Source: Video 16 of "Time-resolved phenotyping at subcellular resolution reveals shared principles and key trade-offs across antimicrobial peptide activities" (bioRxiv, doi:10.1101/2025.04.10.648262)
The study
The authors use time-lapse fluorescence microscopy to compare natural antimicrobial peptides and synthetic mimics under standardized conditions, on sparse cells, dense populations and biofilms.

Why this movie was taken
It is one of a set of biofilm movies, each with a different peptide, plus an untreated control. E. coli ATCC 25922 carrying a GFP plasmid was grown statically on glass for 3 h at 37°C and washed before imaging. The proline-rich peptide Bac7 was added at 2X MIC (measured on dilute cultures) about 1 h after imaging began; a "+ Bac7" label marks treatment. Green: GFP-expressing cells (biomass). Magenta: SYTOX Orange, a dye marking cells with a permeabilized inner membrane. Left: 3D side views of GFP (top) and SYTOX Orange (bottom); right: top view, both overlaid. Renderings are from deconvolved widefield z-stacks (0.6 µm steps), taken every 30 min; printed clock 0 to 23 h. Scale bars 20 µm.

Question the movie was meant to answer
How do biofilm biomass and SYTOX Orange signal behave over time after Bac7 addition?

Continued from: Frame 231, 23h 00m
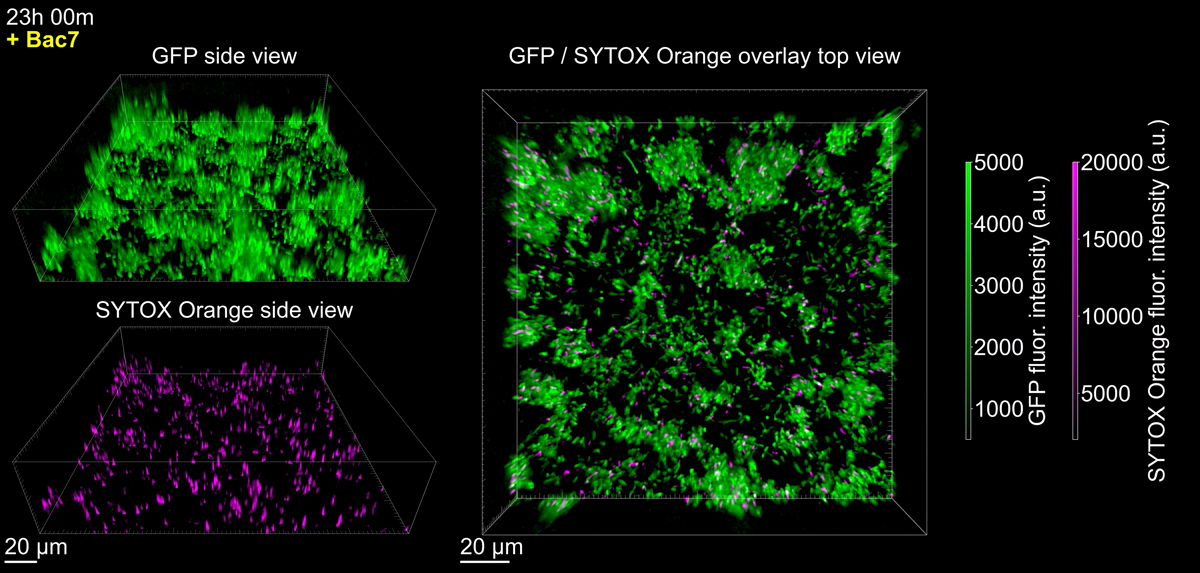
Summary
*E. coli* attached to glass builds a biofilm by dividing, sticking together and capturing neighbours. It enlarged its clumps from 0 h to about 1 h. Bac7, known from other work to enter largely through SbmA and block ribosomes, was then added. Growth had visibly stopped by 1 h 30 min, while most cells still excluded SYTOX Orange. Permeabilization came in two steps: visible spots stayed near 30 until 2 h, climbed to about 150 to 180 by 5 h, held there until about 15 h, then rose steadily to about 460 at 23 h, in clumps and on glass, and were still rising. Anchored clumps and stable GFP persisted throughout. Later biomass gains were mostly abrupt and local, such as the corner clump that rose by 7 h, and probably came from drifting aggregates landing. Bac7 therefore probably stopped growth first, with membrane failure following slowly, cell by cell.

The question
GFP-covered area rises from 24 to 28% before Bac7 acts, stays near 27 to 28% until 3 h, drifts to about 36% by 12 h, largely as aggregates and loose cells arrive, and is retained to 23 h. SYTOX Orange signal rises late and still covers only about a tenth of the biomass area at the end. Compare 0 h (no dye signal), 6 h and 10 h (sparse) with 18 h 30 min and 23 h (more frequent, clumps retained). The untreated biofilm fills the field by about 4 h and saturates GFP by 10 h with almost no dye signal, so Bac7 exposure, not nutrient shortage, accounts for the early arrest. Its blank late dye view is weaker evidence, because dense growth may hide or deplete dye. PR-39 and Tur1A also hold biomass, but by 10 h their biofilms show much more dye, so slow permeabilization is marked with Bac7. The movie answers the question clearly, but why cells finally leak stays open, late starvation could contribute, and viability is not measured.

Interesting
Aggregates keep landing, shifting and reshaping during arrest (6 to 7 h, 8 to 8 h 30 min, 15 h). Adhesins or matrix made earlier may hold cells together without new protein. Anchored clumps do not collapse, unlike *Klebsiella pneumoniae* biofilms treated with bac7(1–35) (PMC12677791). I am fairly sure of the transport, but unsure of the molecules. Test adhesin and curli mutants, and image faster under controlled flow.

Permeabilization is strikingly uneven: at 23 h, dye-positive cells lie beside dye-excluding ones, on glass and in clumps alike. Cells may differ in peptide uptake, growth state or damage tolerance. On sparse glass many marked cells appear where no GFP-positive cell had been, so some probably drift in. I am sure of the unevenness, not its cause. Track single cells with labelled Bac7, compare an *sbmA* mutant, and test regrowth after washout.

Loose rods shorten early, from a median of about 3.3 µm at 0 h to 2.6 µm by 1 h 30 min, then stay at about 2.5 to 2.8 µm to 23 h. The untreated biofilm's rods also shorten by 2 h, so this is probably completion of divisions rather than shrinkage during arrest, and the constant length afterwards supports the arrest. My confidence is moderate, because clipped brightness at 0 h inflates the first value and another measure showed little change. Measure lengths with a membrane dye at higher resolution.

